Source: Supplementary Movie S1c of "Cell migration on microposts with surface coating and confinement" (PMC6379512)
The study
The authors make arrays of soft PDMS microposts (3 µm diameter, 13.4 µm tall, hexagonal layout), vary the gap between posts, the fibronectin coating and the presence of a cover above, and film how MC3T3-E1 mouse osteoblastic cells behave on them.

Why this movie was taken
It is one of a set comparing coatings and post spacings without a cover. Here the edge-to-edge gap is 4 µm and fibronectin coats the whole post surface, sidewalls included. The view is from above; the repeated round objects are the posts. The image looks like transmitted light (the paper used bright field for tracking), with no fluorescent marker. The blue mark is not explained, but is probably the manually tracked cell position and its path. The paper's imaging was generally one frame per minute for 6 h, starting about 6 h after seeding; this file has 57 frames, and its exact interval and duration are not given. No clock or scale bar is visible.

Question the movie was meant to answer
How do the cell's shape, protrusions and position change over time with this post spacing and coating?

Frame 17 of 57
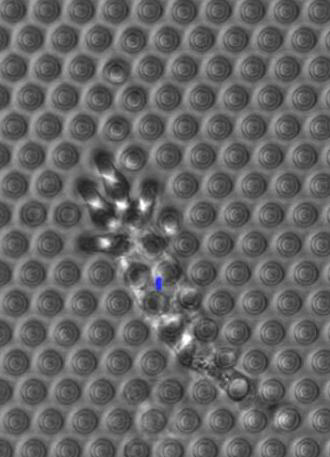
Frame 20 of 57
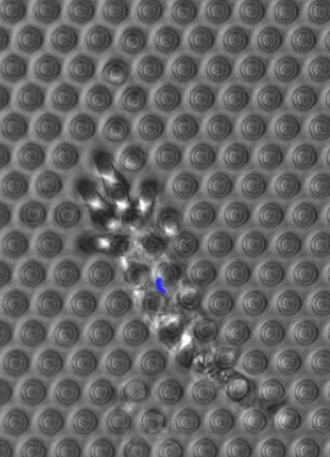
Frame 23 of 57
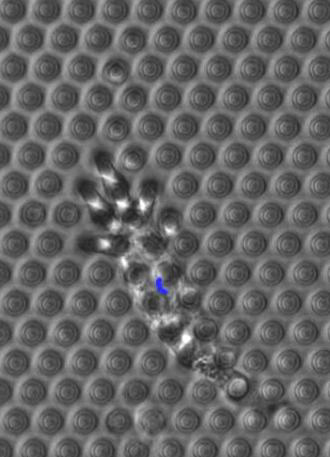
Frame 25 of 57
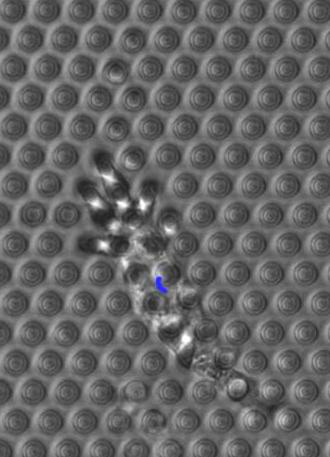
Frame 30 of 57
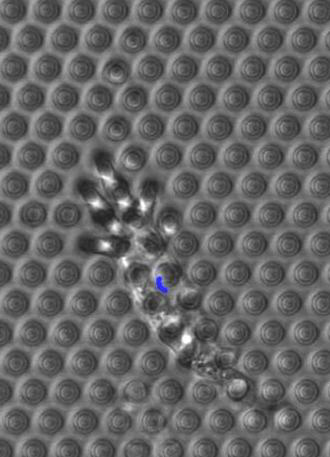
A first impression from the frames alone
The fan hands load inward one post at a time, and the inner row may load before the outer post unloads. Seen: in the next row toward the body, one post's inner bright patch is diffuse in frame 1 but compact and bright by about frames 20-30. The central outer post keeps its patch until about frame 28, then fades until about frame 47 to a pale rounded top. The neighbouring inner-row post gains a patch from about frame 38. Focus drift should not brighten some posts and fade others. Inference: the patch marks tilt, so the cell is moving traction inward post by post. One post seems to load before the other lets go, which would be active re-gripping ahead of release, not passive takeover of dropped load. The fading is spread over many frames. An elastic post whose adhesion snapped should recover at once, so adhesion slip or a gradual fall in pull is more likely. A fan that unloads in this order could be a rear preparing to release, but no release is seen.

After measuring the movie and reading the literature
Trapped cell shifts its pull between posts
In one nearly stationary bone-forming cell wedged among flexible posts, one inner post leaned further in before two edge posts slowly eased back, but only one of three inner posts did this and one edge post was then pulled again, so an orderly inward handover is not shown.

The test that would settle the idea, focal stacks with an adhesion label, cannot be run on this movie. Cause is untested, the frame interval is unknown, and everything below concerns one cell.

The cell is wedged between fibronectin-coated posts and hardly moves. At its broad end several posts lean inward, each ending in a bright patch. I fitted the lattice of unbent posts and measured each patch from its post's rest position.

One inner-row post of three loads. The left one moves from 3.2 to nearly 4.0 µm, starting at frame 15 (95% 13.5-16.3). Two outer posts of four show sustained unloading. The central one begins at about frame 27 and falls by about 1.1 µm over 20 frames; the order holds in every fit window tried. Empty posts stay within about 0.1 µm.

Much speaks against a handover. The central inner post brightens from about frame 10, not 38, with no measurable displacement, and the inner-right post does not load. Two outer posts also lean further in at frame 16, so the first rise is not confined to the inner row. The left outer post eases by about 1.4 µm and is then pulled back by nearly 0.5 µm. The right outer post dips and recovers. The inner-left post loses 0.4 µm during frames 36-47, while the outer posts are falling. Correlation does not establish an order. Both easing posts adjoin the same inner post, so there is one independent event.

In Movie S1a, a moving cell on top-coated posts, inner posts bend before their outer neighbours let go in 2 of 2 rear pairs, though the second inner post may be responding to the first release. There the left outer post snaps from 2.1 to 0.5 µm within two frames while the inner one rises from 0.7 to 1.4 µm. Two other measures of the earlier S1a bending were weaker or did not show it. Inner loading before outer release is therefore probably ordinary for a retracting rear. Movie 1c shows no snap and no matching gain, which favours easing over dropping. Slip, reduced pull and contact between crowded posts remain possible.

The paper describes this condition only as perturbation without movement and plots its speed. The nearest paper opened, PMC12494029, reports force passing between adjacent adhesions at the leading edge. What remains new is a slow, incomplete and partly reversed unloading in one trapped cell: a modest case of known traction redistribution.

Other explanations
1. Ordered inward handover by active re-gripping before release (about 8%). For: inner-left 15 precedes central outer 27 in every fit window; same order in S1a. Against: 1 of 3 inner posts; two outer posts rise at the same time as inner-left; inner-left falls during most of the outer unloading; the left outer post reloads; rate correlations outer against inner-left are -0.62 (null 95% 0.57) and -0.52 (0.52) at lag 15, the edge of the search, with positive peaks of similar size, 0.60 and 0.52, at lags -13 and -11.
2. Passive takeover of dropped load (about 3% in 1c). For: in S1a inner-left rises further, 0.7 to 1.4 µm, as the outer post snaps. Against: in 1c the inner rise comes first and no matching gain follows.
3. Cell-wide drop in contraction (about 12%). For: left, central and right outer and inner-left posts all fall within frames 27-47. Against: top, inner-right and second middle posts never cross downward.
4. Optical effect, or bent posts touching or sticking (about 12%). For: top-post patch distance 4.5 µm exceeds the 4 µm gap; Fig 6B,C show posts crowded together within cells. Against optical drift: empty posts stable, neighbours change with opposite sign. Contact is not excluded.

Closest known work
Nearest opened: PMC12494029 (passages). Micropillars with a FAK sensor; force and FAK activity pass sequentially through adjacent new adhesions at the leading edge, and force oscillates in high-tension adhesions before disassembly; it also cites out-of-phase tugging among neighbouring adhesions. Same: neighbour-to-neighbour changes of force on posts. Differs: growing front of migrating cells with molecular readout. Left as new: only the slow, incomplete, partly reversed unloading in one cell between side-coated posts.
PMC9061871 (passages) and PMC9814462 (passages): same group and cell line; rear traction builds, then drops on release. Same: rear loading and release. Differs: regional sums on top-coated posts, no post order.
PMC8060400 (search result only): force-FAK coupling at single adhesions.
Six searches found no inner-before-outer post order in a stationary cell; many hits were irrelevant, so absence is weakly supported.

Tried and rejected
Drift and display change: rejected. Duplicate or spliced frames: no zero difference and no outlier. Central inner post as a second loading step: no displacement gain. Cross-correlation order: unconvincing. Whole-cell slip at 24->25: only the middle-left post passed the threshold.
S1a, measurements that disagreed: cumulative profile tracking gave inner-left +0.46 µm before release but can accumulate error (control ctl2 0.20, ctl3 0.06), and a wide dark-area centroid moved only about 0.1 µm from frame 1 to 35, less than its control wandered. A non-cumulative dark-arc position corrected by empty posts gave -0.06 to 0.6-0.8 µm by frames 30-35, and the bend is visible. ctl1 was next to another cell and was discarded.
First-draft statements corrected: S1a snap 1.2 µm is now quoted from the non-cumulative measure; "loading for about 30 frames" is narrowed to about frames 15-35.
Forces: beam formula gives 12.4 nN/µm for a tip load, but grip height is unknown, so no force is claimed.

